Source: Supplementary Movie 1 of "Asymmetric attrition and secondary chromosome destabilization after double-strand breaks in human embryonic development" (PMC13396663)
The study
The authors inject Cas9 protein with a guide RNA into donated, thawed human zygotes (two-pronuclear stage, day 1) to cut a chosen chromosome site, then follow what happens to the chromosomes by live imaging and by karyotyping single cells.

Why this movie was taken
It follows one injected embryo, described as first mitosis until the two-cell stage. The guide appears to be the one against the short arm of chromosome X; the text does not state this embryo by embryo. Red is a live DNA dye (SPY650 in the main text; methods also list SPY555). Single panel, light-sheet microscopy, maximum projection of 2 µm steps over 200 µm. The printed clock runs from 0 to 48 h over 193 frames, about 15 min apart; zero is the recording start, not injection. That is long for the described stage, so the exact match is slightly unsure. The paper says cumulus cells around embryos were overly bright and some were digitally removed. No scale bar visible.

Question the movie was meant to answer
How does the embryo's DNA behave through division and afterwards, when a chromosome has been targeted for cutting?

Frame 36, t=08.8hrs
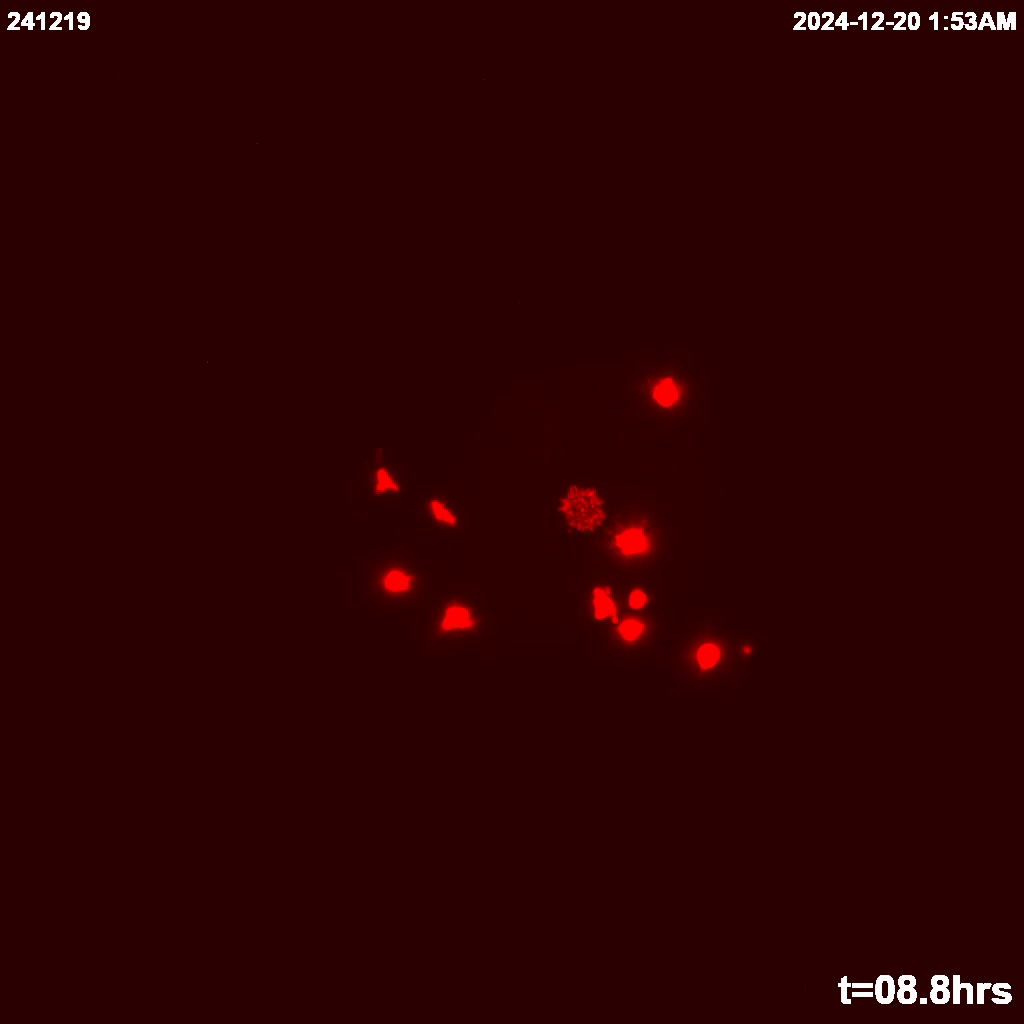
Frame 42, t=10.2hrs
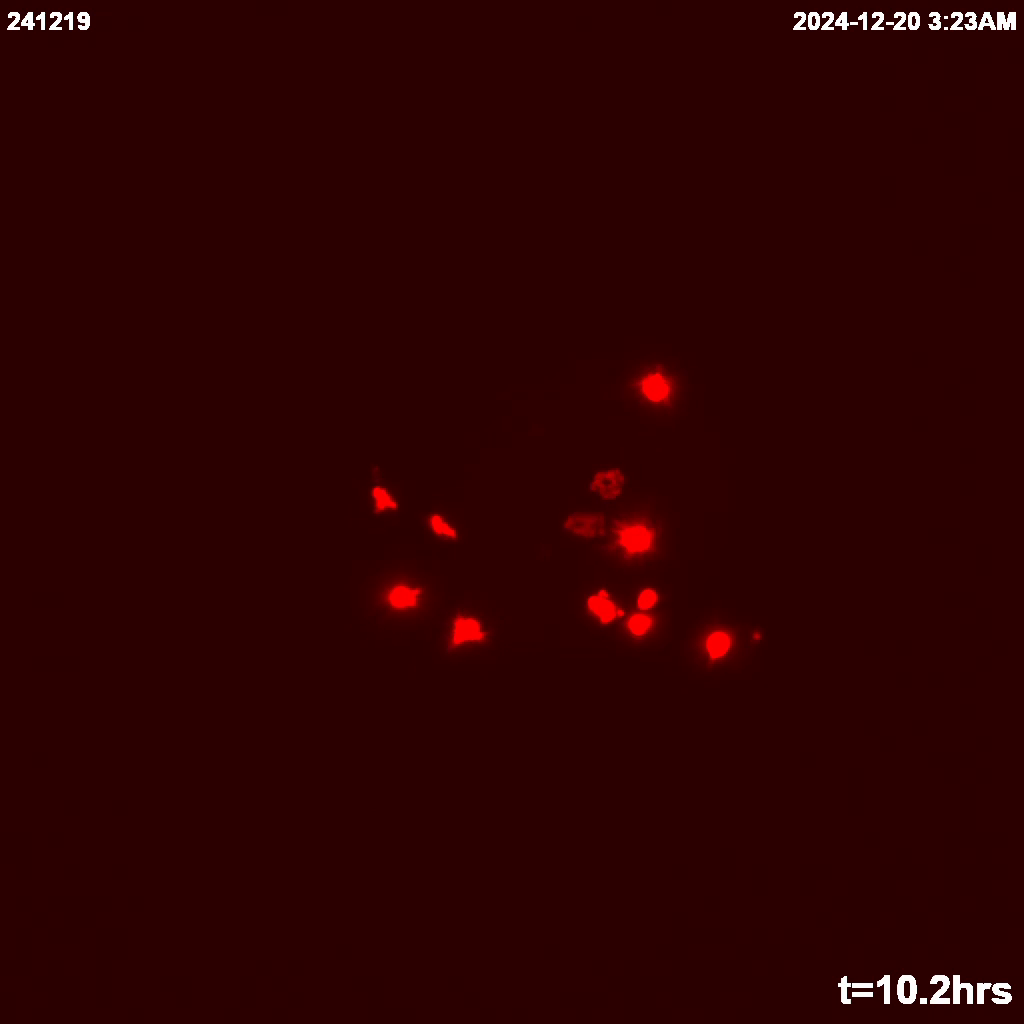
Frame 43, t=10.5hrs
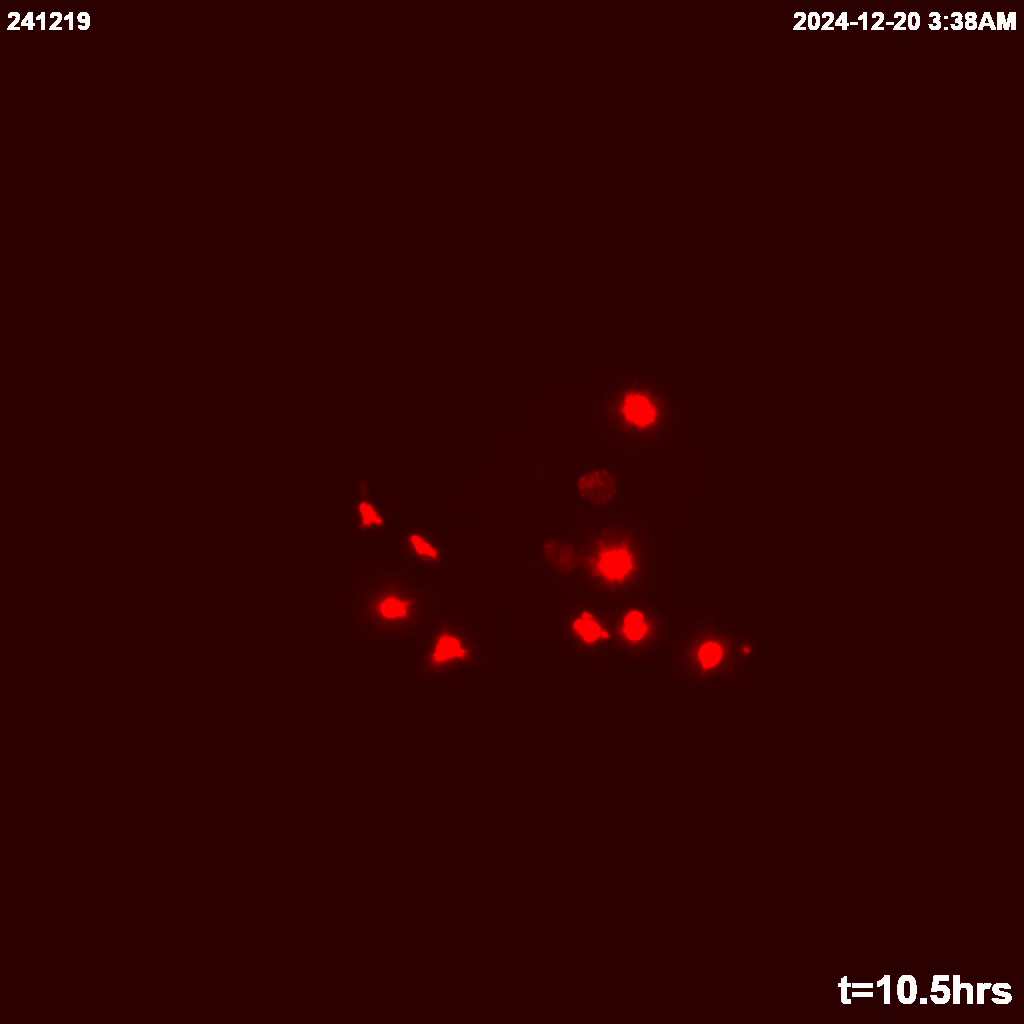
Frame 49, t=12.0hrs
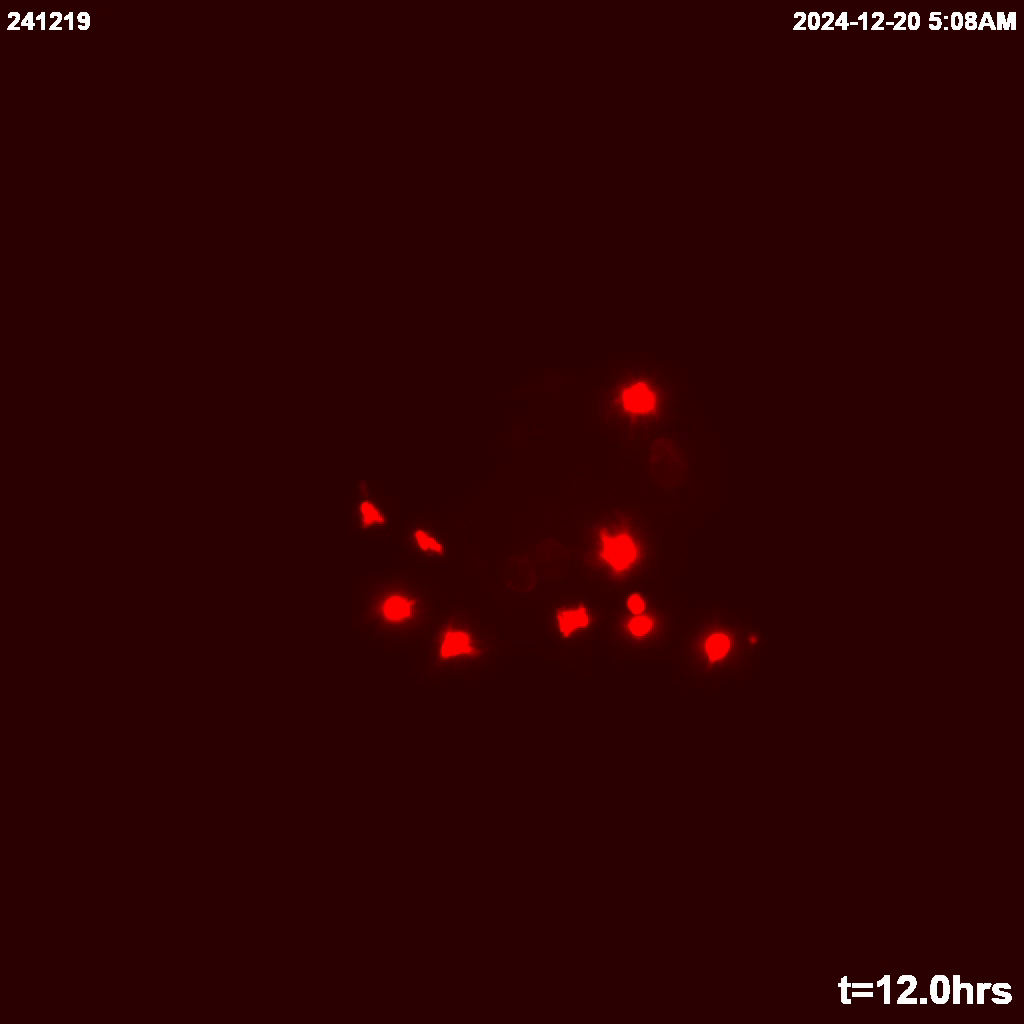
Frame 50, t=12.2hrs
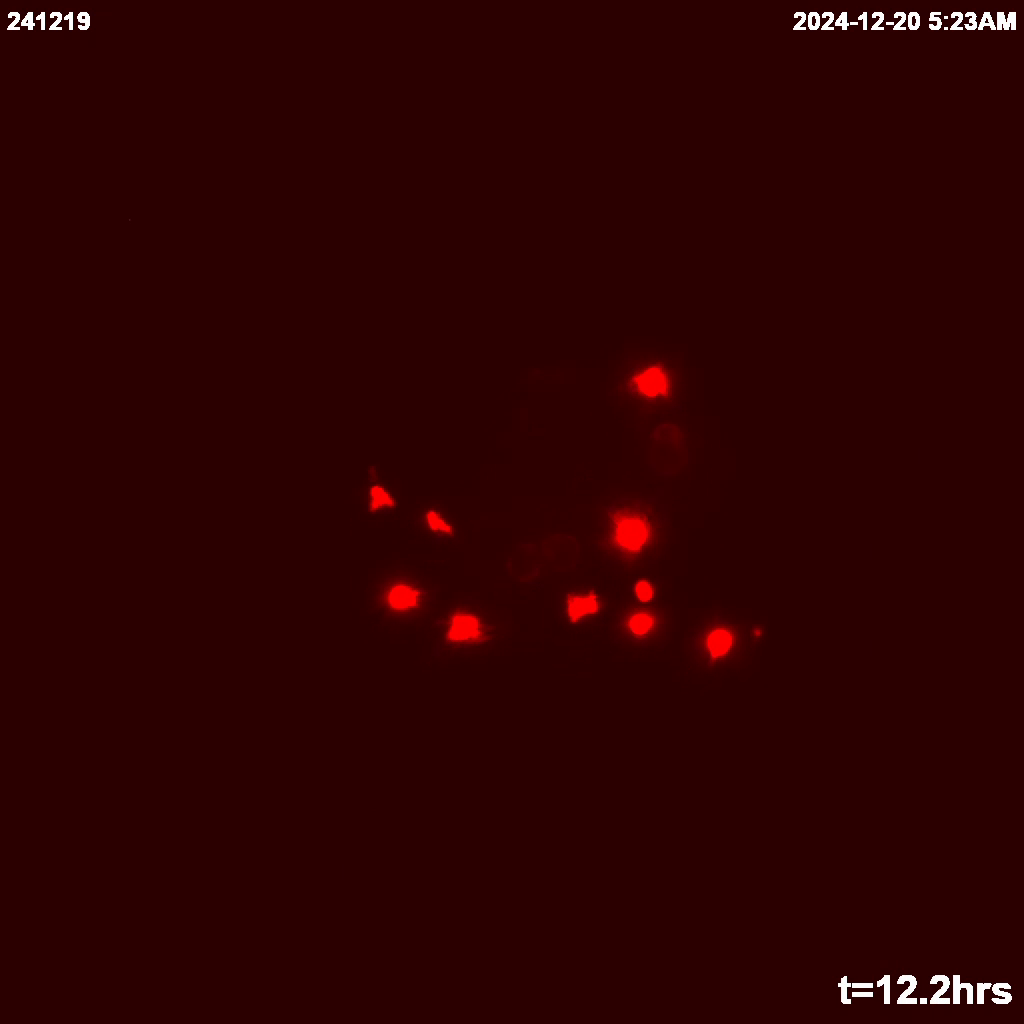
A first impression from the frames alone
An unaligned speck moves outward ahead of one chromosome set and may be the precursor of that daughter's micronucleus. A tiny DNA dot lies just below the plate at 9.5 h. The notes follow it from 8.8 h and record that it moved outward ahead of the lower set between 9.5 and 10.0 h while the cumulus nuclei hardly moved. Lagging acentric DNA is usually expected to stay near the midzone, so movement ahead of the chromosomes would suggest polar ejection, cytoplasmic flow or attachment to spindle microtubules. The same daughter later shows the extra body, but identity is lost between about 10.2 and 16.2 h.

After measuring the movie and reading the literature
Broken chromosome piece drifts outward ahead of chromosomes
In a Cas9-cut human embryo, a small loose piece of DNA moves outward ahead of one separating chromosome set, as a second embryo also shows; the paper already identifies the piece as a broken chromosome arm that became that cell's micronucleus, but why it moves outward is untested.

What moves the piece, and its visual identity with the later micronucleus, could not be tested: there is no spindle label, only 15-minute projections, and the speck is lost after frame 42.

A human zygote, apparently injected with Cas9 against the short arm of X, enters first mitosis with a DNA speck separate from its chromosomes. The speck is genuine: peaks of 90-109 grey levels at frames 37-40 against empty-window maxima of 54-57, and it is already present beside the lower parental group at frame 30. Frame 42 alone would not pass that test. It waits about 33 pixels from the plate centre, then at anaphase lies 54, 67 and 71 pixels out. Along the division axis it is 61-68 pixels from the midpoint while the lower set is 17-24. Cumulus nuclei barely move in the main interval. Against steady transport, it moves slightly back at frame 39, and its lead does not grow from frame 41 to 42.

Movie 2 repeats the behaviour, making 2 of 2 detached first-division fragments. There the piece goes from 24 to 59 pixels while the plate is still at metaphase, passes an unlabelled haze that is probably the pole region, and at anaphase is 69 then 81 pixels out with its set at 16 and 23. Two lagging pieces in that cell stay at the midzone. The lead is temporary: the piece stalls and its set overtakes. Movies 3-6 show no such fragment by eye, so they do not test direction. Third-division stills in Fig 4F and Supplementary Fig 6A show fragments not clearly leading, so no general rule follows.

The micronucleus link is the paper's, from karyotype in this one embryo: one daughter gained the acentric X arm and its sister lost it, and Fig 4B arrows this speck from prometaphase to micronucleus. In pixels the third body is resolved only from about frame 60, and a tail at frames 44-47 is another possible source. So the headline claim is in the source paper; the direction is printed in Fig 4B and 4D but not described in the passages read.

'Polar ejection' usually pushes the other way (established knowledge). Poleward movement of acentric DNA is known in Drosophila (PMC7886193), where it lags rather than leads. Movie 2's metaphase movement favours spindle-linked transport; the main movie's single anaphase jump fits flow equally well (inference). Scale is uncertain, 0.26-0.42 um per pixel. What is left as new is a measured outward lead in two embryos.

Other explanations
1. Cytoplasmic flow or cell elongation carrying an off-spindle particle: about 35-40%. For: in the main movie nearly all displacement is in the anaphase-onset interval, and the lead then stops growing. Against: the Movie 2 fragment moves about 29 px in the image during metaphase while the plate moves about 7 px the opposite way.
2. Polar ejection force: usually pushes arms from pole to equator, the wrong direction for plate-to-pole motion (established knowledge); could act only beyond the pole. About 15% as sole cause.
3. Intact unaligned chromosome with a kinetochore: about 10%; pixels cannot exclude it; the arm-specific karyotype argues against.
4. The later extra body has another source, e.g. the tail beside the lower nuclei at f44-f47, itself lost by f48: about 20%.
5. Debris, polar body or cumulus: about 3%; does not move with cumulus nuclei and sits beside the pronuclear groups at f30.
6. Projection tilt: the plate is seen as a rosette and then obliquely, so metaphase distance in the main movie may be lateral; at anaphase the axial lead is large. Movie 2 is near side-on, so less affected.

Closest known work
Nearest: PMC13396663 (opened): same embryo, speck, micronucleus and karyotype; left as new is only the measured outward lead in two embryos and its metaphase start in Movie 2.
PMC7886193 (opened): I-CreI acentrics in Drosophila neuroblasts move poleward, and unseparated sisters go together to one pole; differs: they lag behind the set. It cites LaFountain 2001, flux-driven poleward motion of acentric fragments in insect spermatocytes (PMC60775; tried, not available; known by title only).
PMC10307639 (opened): shattered acentric fragments cluster and go to one daughter in human cells; no lead measured in passages read.
PMC9643329 (opened) and PMC11199590 (opened): human first mitoses; equatorial laggards become micronuclei; passages read describe no leading fragments.
PMC2664963 (abstract only): kinetochore-free DNA beads move poleward in mouse eggs.

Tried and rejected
Followed the speck into f43-f74 at raised contrast: lost. The third body beside the lower nuclei is resolved only from about f60-66 and holds one or two bright dots by f122-138, like Fig 4B. Rejected drift and debris. Looked by eye for leading fragments at first division in Movies 3-6: none; a sub-threshold speck there cannot be excluded. The dot in Movie 4 near (405,280) stays in about the same place and does not leave the plate. Movie 3 third mitosis was too coarse in my display to score. The searches found no report of leading acentrics in a human embryo; the index is partial.

